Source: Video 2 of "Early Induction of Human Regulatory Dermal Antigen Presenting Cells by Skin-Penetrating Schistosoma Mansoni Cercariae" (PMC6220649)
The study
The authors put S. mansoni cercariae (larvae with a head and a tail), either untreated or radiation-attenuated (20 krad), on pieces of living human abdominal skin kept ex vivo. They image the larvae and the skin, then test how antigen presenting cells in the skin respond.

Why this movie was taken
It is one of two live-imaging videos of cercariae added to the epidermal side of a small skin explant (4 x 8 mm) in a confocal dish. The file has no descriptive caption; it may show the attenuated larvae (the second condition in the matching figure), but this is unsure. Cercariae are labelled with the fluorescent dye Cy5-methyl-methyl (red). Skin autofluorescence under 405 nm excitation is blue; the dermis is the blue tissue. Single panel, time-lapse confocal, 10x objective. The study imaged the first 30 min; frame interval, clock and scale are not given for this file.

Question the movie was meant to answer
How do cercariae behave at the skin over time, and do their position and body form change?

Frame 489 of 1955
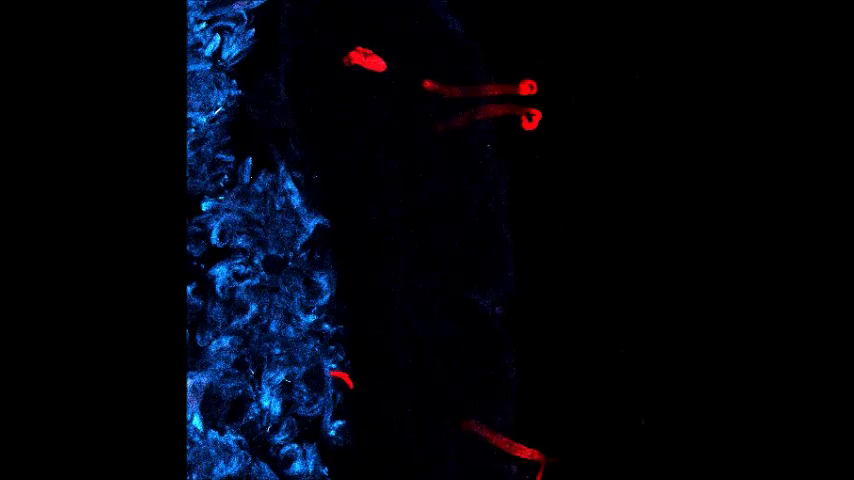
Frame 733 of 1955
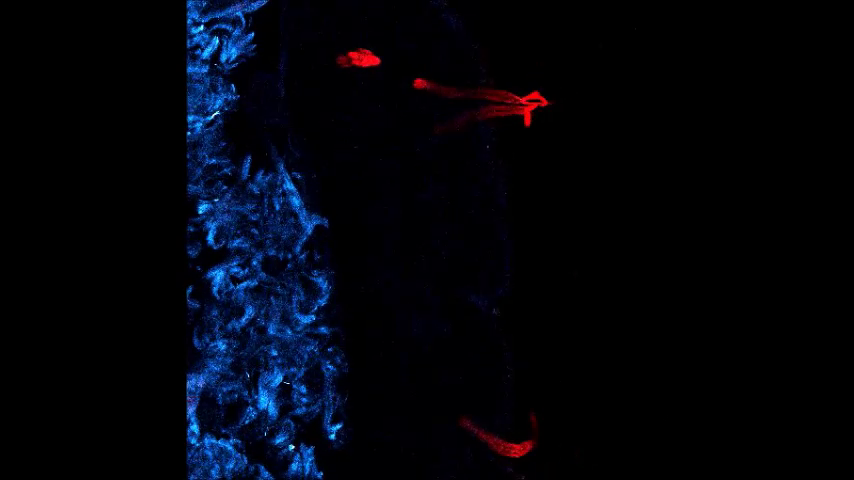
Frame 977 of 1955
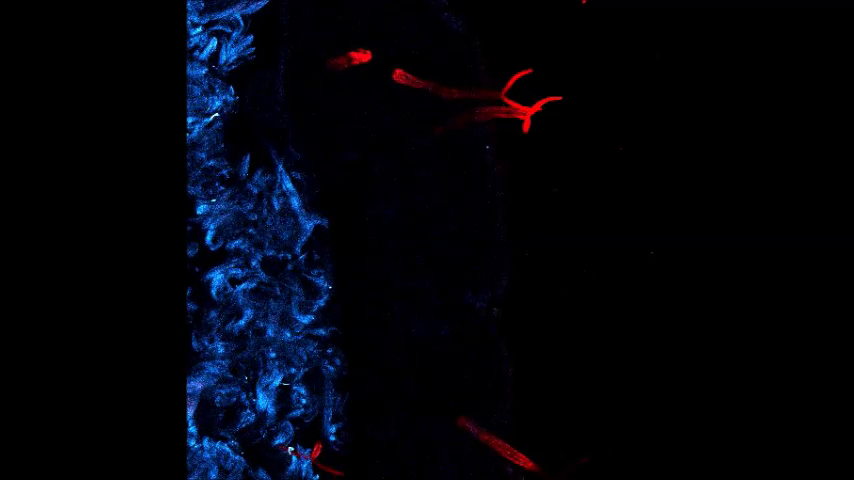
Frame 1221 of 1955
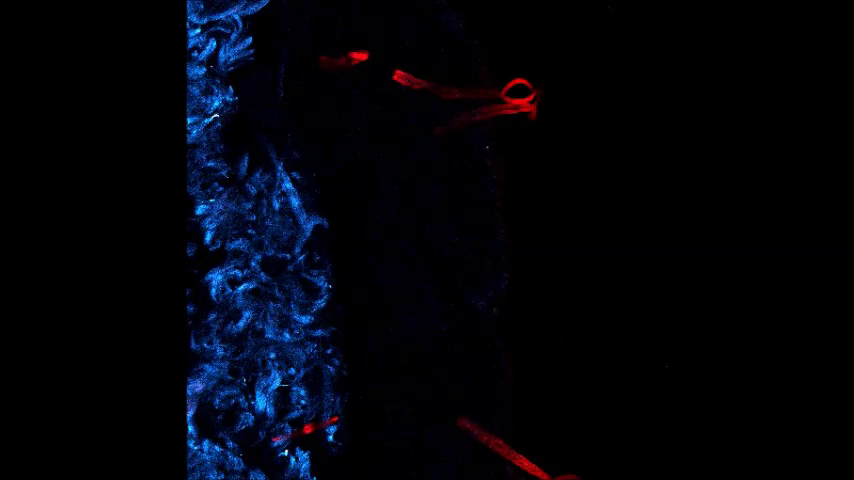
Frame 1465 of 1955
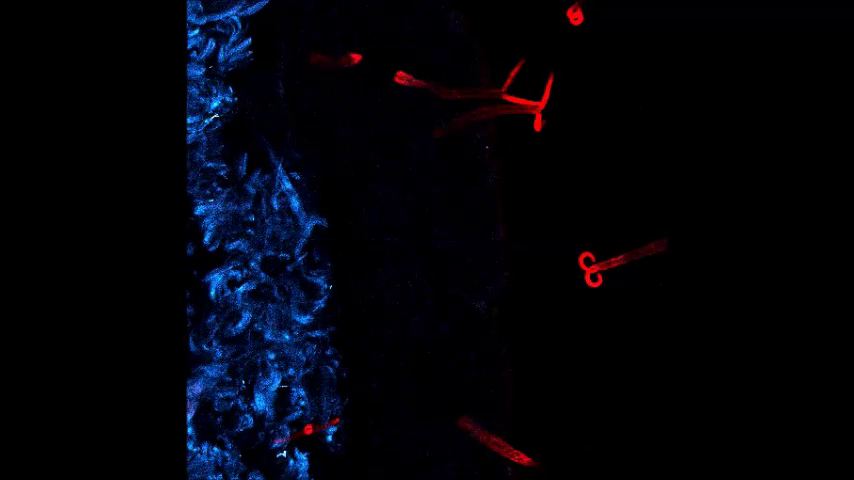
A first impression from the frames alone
Abandoned tails change resting posture from tight coils to open, straight forks, and scan-streaked beating becomes rare. Frames: from about 217 to 781 both tails rest with forks in tight rings or knots between streaked bursts. From about 977 the forks are often open arcs, with some loops at 1221 and 1339. From 1451 to the end they are mostly held as straight or kinked Y shapes. The last clear streaked bursts in the sampled frames are near 1172-1283. Tails outside the skin still hold ring-shaped forks at 1451-1953, so the change is not general to all tails in the dish. Inference: a tail cut off from body nerve centres, or running down its energy store, may lose flexor tone in stages: fast beating first, coiling next, slow bending last. Mechanical blocking of the fork base at the skin could instead hold the forks open.

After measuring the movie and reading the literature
Shed larval tails uncoil but keep moving
After blood-fluke larvae burrow into human skin and leave their tails behind, two neighbouring tails in one film stop fast thrashing and lose their tightly coiled forks, and one of them later holds its fork straight, while slower bending continues to the end.

First, the limits. The cause could not be tested: there are no cut tails in free medium, no calcium or fuel measurement, and no clock. Video 1 does not repeat the uncoiling at the same stage, and a repeat blind test removed half of the 'straight fork' claim.

Schistosome larvae entering skin may drop their tails. In this movie, labelled in Figure 2A as radiation-attenuated larvae, two neighbouring tails stay planted at the skin surface after their bodies move on. The first reader said their forks go from coils to open, straight arms and that fast beating becomes rare.

Loss of coiling is seen in 2 of 2 tails. In 64 shuffled frames, coils appear in 6 of 16 (upper) and 7 of 16 (lower) before frame 870, and in 0 of 48 afterwards for both. A lasting straight fork is seen in only 1 of 2. The upper tail is a ring or arc in 21 of 24 frames at 870-1397 and straight in 22 of 24 after; its arm shape steps from 0.243 to 0.143 at frame 1397, at three thresholds and in block medians. The lower tail opens early, then keeps hooking at times: 3 of 20 scorable frames before 1397 and 4 of 18 after.

The beating claim needs correcting. Strong streaking is essentially gone after about frame 381, much earlier than stated, but weak zigzags and slow bending continue to the end. Free larvae still streak late, a moderate positive control. Of three outside forks, one is also open, so the outside comparison is weak.

There is a confound. Between about 690 and 870, long after separation, the upper tail slid about 26 pixels inward and its fork base came near the skin edge. Its coil-to-ring change coincides with this, and it is the only tail that ends straight. Yet straightening follows about 500 frames later with the tail stationary.

I favour decline of a separated tail, at 45%, over mechanics, at 35%; the two may combine, and nerve loss or spent fuel is inference. Spikes recorded at the tail base of two marine species suggest that a shed tail could keep a rhythm source.

In Video 1 one tail tip stays knobbed in 27 of 27 scorable frames to 1237, then shows an extended hooked arm in 4 of 4 late ones.

The source prints early and late postures in Figure 2A without comment in the passages I read. A 2012 paper on morphological changes of detached tails is cited elsewhere but could not be read, so novelty is uncertain and the finding is modest.

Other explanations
1. Mechanical or geometric, about 35% as main cause. FOR: the upper tail's coil-to-ring change coincides with its 26 px inward shift and its fork base reaching the faint skin edge; its lower arm then lies against the neighbour; the lasting straight posture is seen only in this tail, the one that shifted. AGAINST: straightening at 1397 occurs with the stump fixed; the lower tail also loses coils without a detected shift (its stump is too dim to track).
2. Ordinary repertoire or individual variation, about 12%. FOR: a free larva holds an open arc (1837-1905), the lower tail alternates straight and hooked, Video 1 differs. AGAINST: coils 0 of 48 after 870 in both tails.
3. Laser, dye or medium damage with time, about 5%; not separable from decline. FOR: repeatedly scanned, dyed. AGAINST: newly arrived free larvae still thrash, but were scanned less.
4. Imaging artefact, about 3%. FOR: the lower tail dims, and the hole score was contaminated by another tail. AGAINST: upper-arm shape holds at three thresholds and by eye.

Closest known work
Nearest opened: PMC6220649, the source itself: shows shedding, thrashing and both fork postures in Figure 2A. Left as new: the order and frame timing of thrashing loss, coil loss and (1 of 2) straightening, and the late inward shift of one tail.
Other passages opened: PMC8275615 and PMC6816793, tails as motile, metabolically active part, no shed-tail posture in what I read; PMC4890892, tail-base spikes in two marine species; PMC2442878, nothing on shed tails.
Not opened: Coultas and Zhang 2012, J Parasitol, whose title, cited in PMC8275615, includes 'observation of morphological changes of detached cercariae tails'; not found by search. It may already describe this. PMC3217644 is not in the open collection. The source's reference 61 was not found.

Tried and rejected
Hole counting as a ring score: contaminated late by an outside ring-forked tail; my first guess, touching arms, was wrong. Total fork motion: flat, fork moves between nearly all kept frames. Vertical/horizontal gradient ratio: falls 1.79 to 1.27 but also reflects posture. First-sample statement that the lower tail never hooks after 1397: overturned by a second sample. Video 1 motion measure: failed, swamped by saturated skin. Clock from Figure 2A: inconsistent. Third shed tail at the bottom: forks mostly out of frame. Lower-stump tracking: too dim. Beat frequency in Hz: no line time.

